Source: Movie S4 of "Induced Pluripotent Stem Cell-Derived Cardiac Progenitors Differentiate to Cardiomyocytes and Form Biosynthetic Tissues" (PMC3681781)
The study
The authors make induced pluripotent stem (iPS) cells from mouse embryonic fibroblasts, start their differentiation, and use puromycin to select cells in which an Nkx2-5 cardiac enhancer is active (cardiac progenitors). They test what these cells become and how they behave in flat cultures and in 3D gels.

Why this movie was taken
It is one of four similar movies (S3 to S6) of live cells in a fibrin/Matrigel hydrogel cast in a silicone (PDMS) mold. The mold has hexagonal posts, each 800 µm long and 200 µm wide; the paper describes elliptical pores in the gel around the posts, which are probably the dark ellipses here. The cells carry a red fluorescent protein driven by the Myh6 promoter, a reporter for cardiomyocytes. The red image is probably this signal, but the caption does not name the channel. Single view, no added drug or electrical stimulus mentioned. Culture age, frame interval and scale bar are not given.

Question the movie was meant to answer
Do the cells and gel move during the recording, and if so where, in what pattern and how regularly?

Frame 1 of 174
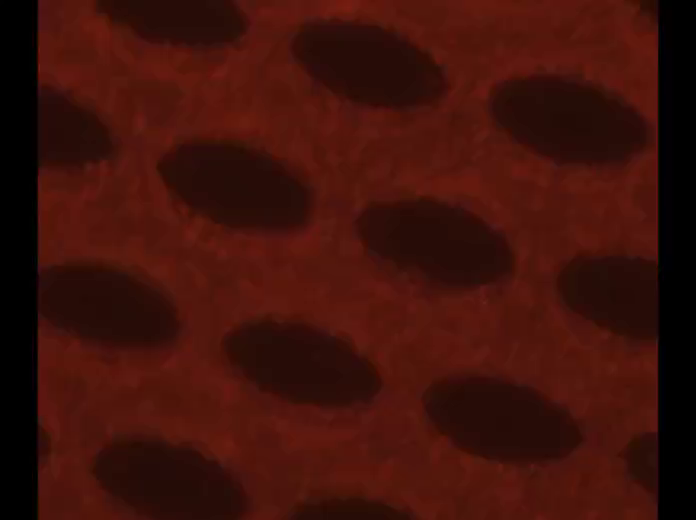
This tissue is a porous gel sheet that probably holds many cardiomyocytes, derived from iPS cells by way of Nkx2-5-selected progenitors and embedded in fibrin and Matrigel. The Myh6 reporter, if that is the signal here, marks cells that have switched on a cardiac myosin gene, but it does not show that their sarcomeres work, and unlabelled cell types may lie among them. In other fibrin-based engineered heart tissues, cardiomyocytes align along the force lines between silicone posts and beat spontaneously and together (PMC3197640). In such beating, each action potential lets calcium in, the sarcoplasmic reticulum releases more, and the sarcomeres shorten. Gap junctions can spread that excitation, so many cells shorten together and tug the gel.

With no stimulus mentioned, the recording tests whether such beating arises by itself, and whether it is local or shared and regular. Here, the tissue forms an unbroken network around smooth, similarly oriented elliptical pores, with weak, slightly patchy signal in all the strands. A companion recording that appears to show the same field (Movie S3) reveals a narrow post inside each pore, with free space between post and gel, so the strands have room to slide around the posts. Reporter-positive cells probably populate the whole network, although single cells are not resolved and some of the glow may be background. One frame cannot show whether the cells are contracted or relaxed; pore edges and strand texture will be the readout.

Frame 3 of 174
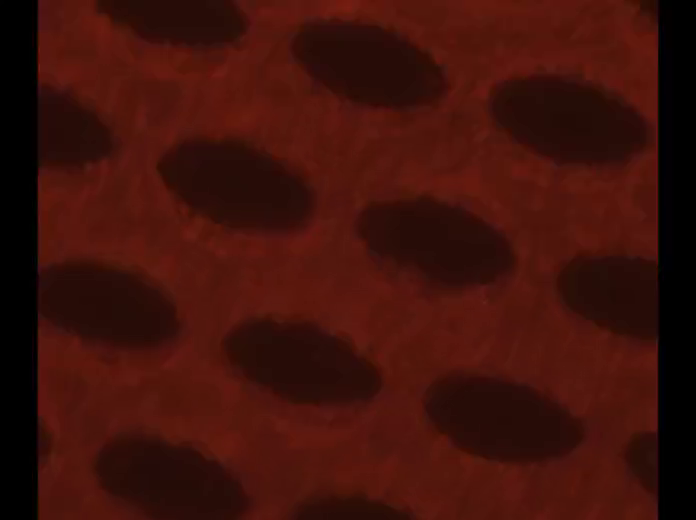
The tissue shows no secure contraction yet and can be read as near rest. Some pore margins toward the left and bottom creep upward by up to about one part in 160 of a pore's length, while those in the middle and right of the top row stay in place. This patchy creep could mean that cardiomyocytes in some strands have begun to pull while others are passive. However, the opening images are probably one picture that the video is still sharpening, which would also produce small, uneven shifts and the change in strand texture.

If it is real movement, calcium-triggered sarcomere shortening is the probable driver, because gel compaction by non-muscle cells would normally be too slow to show between neighbouring frames, unless the movie is time-lapse. A contraction should carry the margins much further and then let them return as the cells relax.

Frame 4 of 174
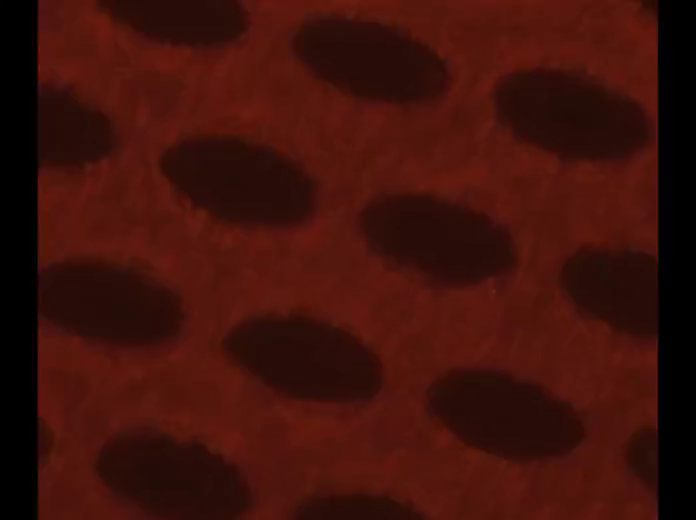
The tissue now moves together, as expected if many cardiomyocytes shorten in the same phase, or if a strongly contracting region pulls on the connected gel. Every pore shifts up and to the right in one step; those in the centre and on the right travel about twice as far as those at the upper-left edge, so the network is deformed and not simply carried as one block. The pores keep nearly the same size and shape, so most of the motion is the gel being towed past its posts, with only slight narrowing or lengthening of the strands. The strongest pull could therefore lie beyond the field, toward the upper right.

Movement of the stage or mold is an unlikely cause: in the companion recording that appears to show this field (Movie S3), the posts stay still while the gel slides around them in the same direction. Gap-junction coupling is a plausible basis for shared shortening, but no excitation is imaged. The margins have not returned, so no complete beat is seen yet.

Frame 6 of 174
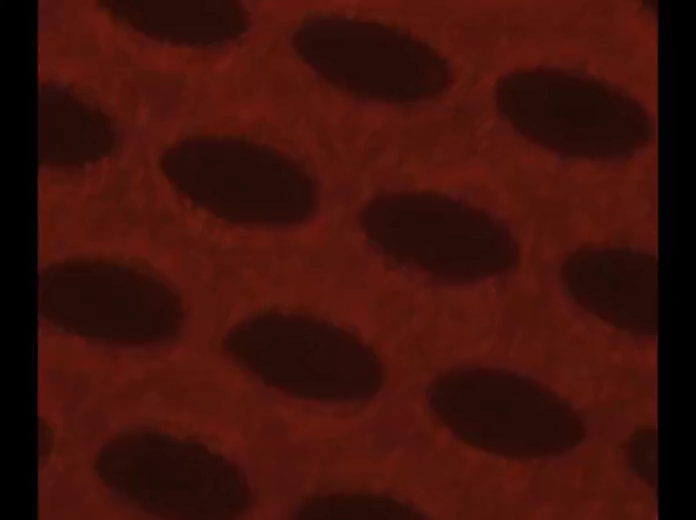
The tissue is still in the same directional pull and shows no sign of relaxing. The pores in the middle and on the right move up again, with only a slight rightward component, while those at the upper left move less than half as far. The motion is again graded across the network, which fits uneven contraction or uneven stiffness of the gel better than a rigid shift, although the differences are near the limit of what can be read.

Pore outlines barely change, so these strands are probably being carried by tension through the fibrin network, with cardiomyocytes shortening elsewhere or all along them. If this is one beat, cross-bridges are presumably still cycling, because calcium has not yet been cleared enough for relaxation. The slow continuation may partly be the video catching up with a rise that was already complete, so the speed of shortening should not be read from it. A sustained shift without return could also be slow drift, and only recoil of these margins would separate the two.

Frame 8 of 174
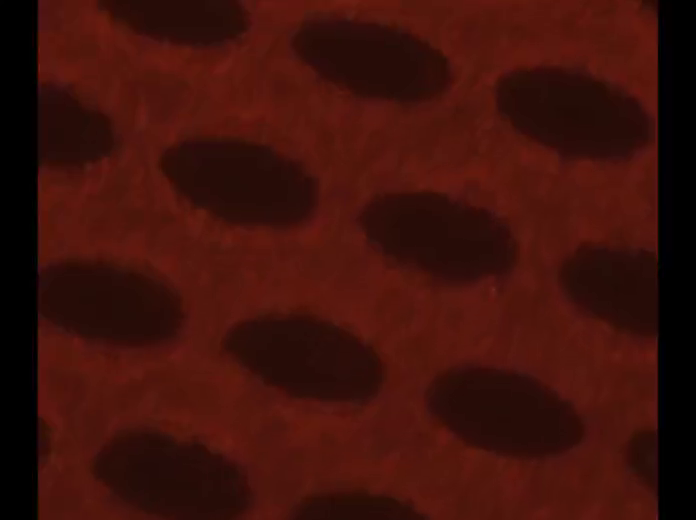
The tissue reaches the far end of its pull and begins to give way. On the right and at the right of centre the pores rise a little further at first, but by the end of the interval nearly every pore has slipped back downward, and most also to the left. The slip is only about a tenth of the distance gained, so no strand is near its starting position.

Because the reversal appears across the whole field, it fits shared loss of tension better than some cells relaxing while others keep pulling. If this is a beat, calcium is probably starting to return to the sarcoplasmic reticulum, cross-bridges are detaching, and the stretched fibrin is beginning to recoil. The shift is small and the early images are still settling, so this remains a tentative first sign of relaxation. The strands keep nearly the same width, so local shortening is still unproven.

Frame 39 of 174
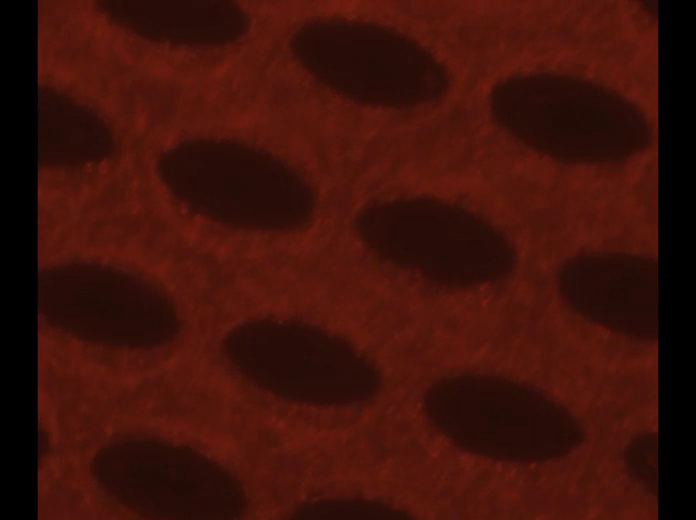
The tissue now beats repeatedly, so rhythmic contraction and relaxation is the best reading. The first pull is released within the next frames, and four more beats follow before the tissue again nears rest at the current frame. Each time the strands shift up and to the right and return, with about seven frames from one beat to the next. The lowest positions after separate beats agree closely, so the gel recoils elastically and leaves no visible compaction.

The centre and right side travel nearly twice as far as the left edge, so the gel deforms as well as sliding; the largest shift is about 6% of a pore's length, roughly 45 µm if the posts are 800 µm long. Fast pull and return fits calcium-triggered shortening, with relaxation as calcium is pumped away. Coupled cardiomyocytes probably shorten almost together, though one strong region pulling passive gel remains possible.

The image refreshes only about every second frame, giving three or four views per beat. Apparent holds and sudden jumps therefore do not measure how long force lasts or how fast it rises. The pores enlarge by only about 1% at the peak.

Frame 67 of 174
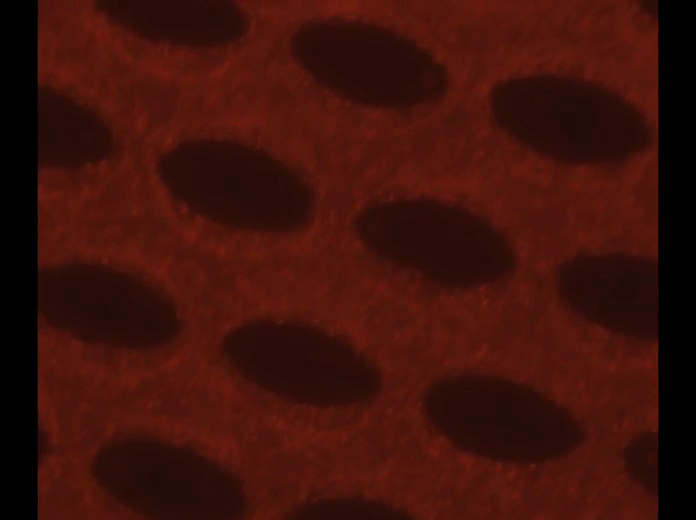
The tissue keeps contracting and relaxing with the same spacing, so the motion looks like an ongoing rhythm. Three more beats occur in this interval, two before and one after a spell of about seven to nine frames in which nothing moves. Direction and extent match the earlier beats, the right side again travels farther than the left, and the tissue finishes back at its usual lowest position.

Such repeatable timing suggests cardiomyocytes driven by a shared rhythm, probably pacemaker-like cells exciting their neighbours through gap junctions, although no electrical activity is imaged. The still spell could be a missed beat, but strand detail is almost identical throughout it, so it may simply be one image repeated by the video. It should not be counted as a cardiac pause on this evidence.

In the last beat, the strands settle a little down and to the left before falling fully, as expected when force fades and the stretched gel recoils. Resting pores keep their size, shape and position, without visible compaction.

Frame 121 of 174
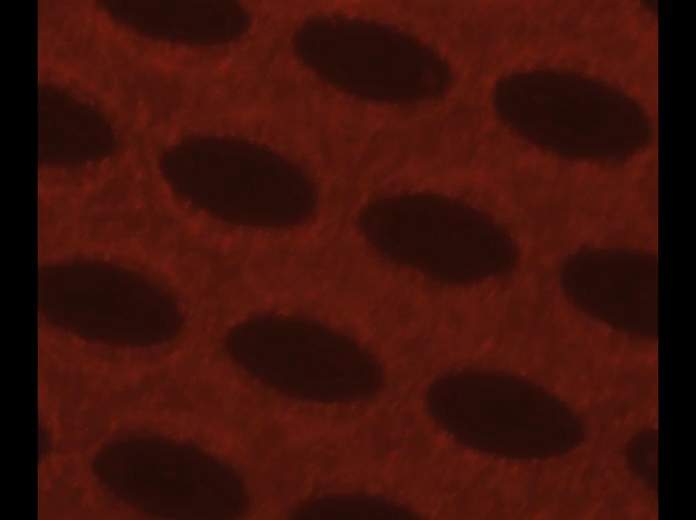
The tissue is still beating in the same pattern, with three beats before and three after a long still spell of about 17 frames. The beats on either side have the same direction, reach and spacing of about seven frames, and the current frame catches the last one partly recoiled. The lowest positions are unchanged from the earlier ones, and pore size is unchanged too, so there is no visible compaction, rundown or progressive drift.

The still spell is not a convincing rest of the muscle. The gel stops about a third of the way up its usual excursion, not at the relaxed position, and strand detail is nearly identical throughout. Relaxed cardiomyocytes should let the stretched fibrin recoil fully, whereas a sustained contracture that then vanished into normal beats would be unusual. A repeated image during continued beating is therefore the more likely explanation.

Repeated elastic return favours cardiomyocytes, probably gap-junction coupled, over slow matrix-pulling cells. Too few distinct positions are seen in each beat to compare the speed of shortening with that of relaxation. Frame spacing is unknown, so the beat rate stays undefined, and the strongest pull may still lie outside this field.

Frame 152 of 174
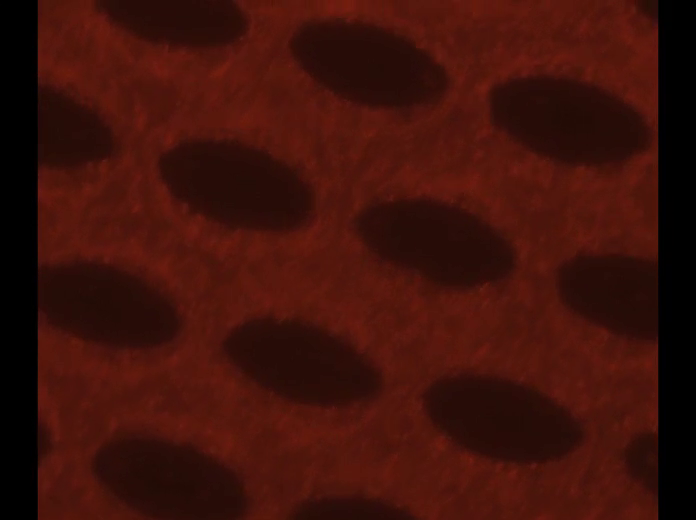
The tissue is still contracting and relaxing late in the recording, with four further beats after the partial recoil seen before, and it ends this interval near its lowest position again. Direction and reach are unchanged, and the centre and right side again travel nearly twice as far as the left edge.

The successive rises are separated by six or nine frames, yet their average stays close to the seven-frame rhythm. A perfectly regular beat seen only every second frame would produce this kind of scatter, as well as the different pauses on the way up and down. The last beat is an example: the strands are seen low, then partly raised, then at the peak, then partly lowered and low again. The partly raised view is probably an upstroke caught midway, so it does not show that the cardiomyocytes were re-excited before they had relaxed.

The even rhythm is what a common pacemaker source with reliable gap-junction spread would give, though neither is imaged. The pores keep their dimensions to within about 1%, so tension mostly carries this gel along elastically, without visible compaction.

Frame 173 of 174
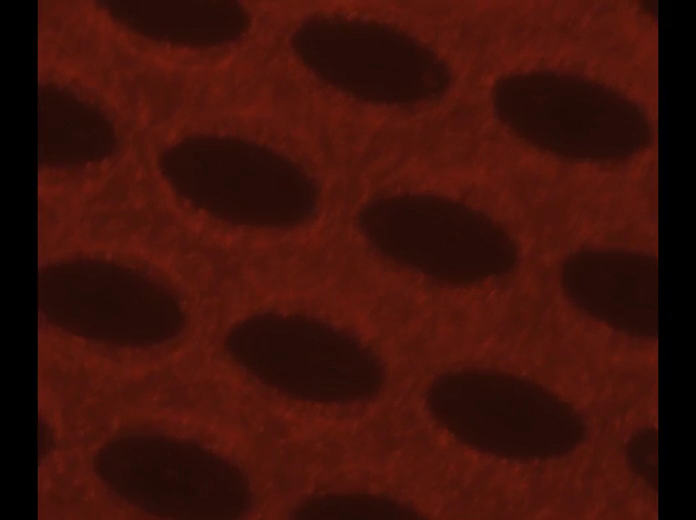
The tissue is contracting again as the recording ends, and the beat looks ordinary. One full beat follows frame 152, then the picture stands still for about 11 frames near the relaxed position. The strands next appear raised, drop to their usual lowest position, and are partly raised again in the current frame.

That last sequence of partly raised, lowest, and rising again matches ordinary relaxation and re-contraction seen several times earlier, when the next view reached full height. The first raised view is therefore probably a beat already relaxing, whose upstroke fell within the still spell, and the current rise is probably caught midway. Nothing here requires early re-excitation or a weaker beat with incomplete calcium recovery.

The still spell could be a genuine missed beat, since the gel is nearly relaxed, but strand detail is almost unchanged through it and a repeated image is at least as likely. The lowest position still matches those at the start of the movie and the pores keep their dimensions. Shared, recurring contraction thus deforms the gel elastically to the end, with its source still unlocated.

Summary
This engineered tissue probably carries iPS-derived cardiomyocytes in a porous fibrin/Matrigel gel. Coupled cells would shorten on calcium release and pull the gel, which springs back as calcium is cleared. The tissue is near rest at frame 1, is pulled up and to the right by frame 4, and repeats this movement to the end. About 19 full beats can be followed, at frames 4–52, 62–86 and 104–157, plus part of one or two after frame 169. Within each stretch the beats fit a single steady cycle of about 7.2 frames. Intervals of 6 to 9 frames, apparent holds and abrupt jumps arise because the image refreshes only about every second frame. The still spells at about 53–59, 87–103 and 158–168 are probably repeated images: strand detail is almost identical throughout each, and the longest stops about a third of the way up a beat. The peak shift is about 6% of a pore's length, roughly 45 µm if the posts are 800 µm long. Pores change size by only about 1% and the lowest positions match throughout, indicating elastic deformation without visible compaction. Calcium, voltage and individual cell shortening were not seen.

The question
Largely answered. The cells and gel clearly move: the whole network shifts up and to the right and returns, nearly twice as far in the centre and on the right as at the left edge. In the companion Movie S3, which appears to show the same field, the posts stay still while the gel slides around them, so stage or mold motion is an unlikely cause. The rhythm is regular wherever the image keeps refreshing, and Movie S3 beats through 335 frames without a long pause. This supports spontaneous cardiomyocyte contraction, given that no stimulus is mentioned. The movie does not show where force originates, whether all strands contract actively, or the rate in beats per minute. Sampling every second frame could also disguise a faster beat.

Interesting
First, the still spells could be taken for intermittent pacemaker firing or failed conduction, but I think repeated images are more likely. Confidence is high for the middle one, because relaxed tissue should not rest a third of the way up, and moderate for the other two, which lie near the relaxed position. Original timestamps would settle this; calcium or voltage imaging would show whether excitation ever stops.

Second, the steady cycle suggests one dominant pacemaker source with reliable spread through the gel. Confidence is moderate for regularity and low for the mechanism. Faster recording would give true beat-to-beat variation and the speeds of shortening and relaxation, and wide-field calcium imaging would locate the source.

Third, nearly rigid pores and a graded displacement suggest that part of this gel is towed past its posts by stronger contraction or a more compliant region elsewhere. Confidence is high for the gradient and low for its cause. Whole-construct strain maps, calcium imaging and cutting selected strands would distinguish local from transmitted force.

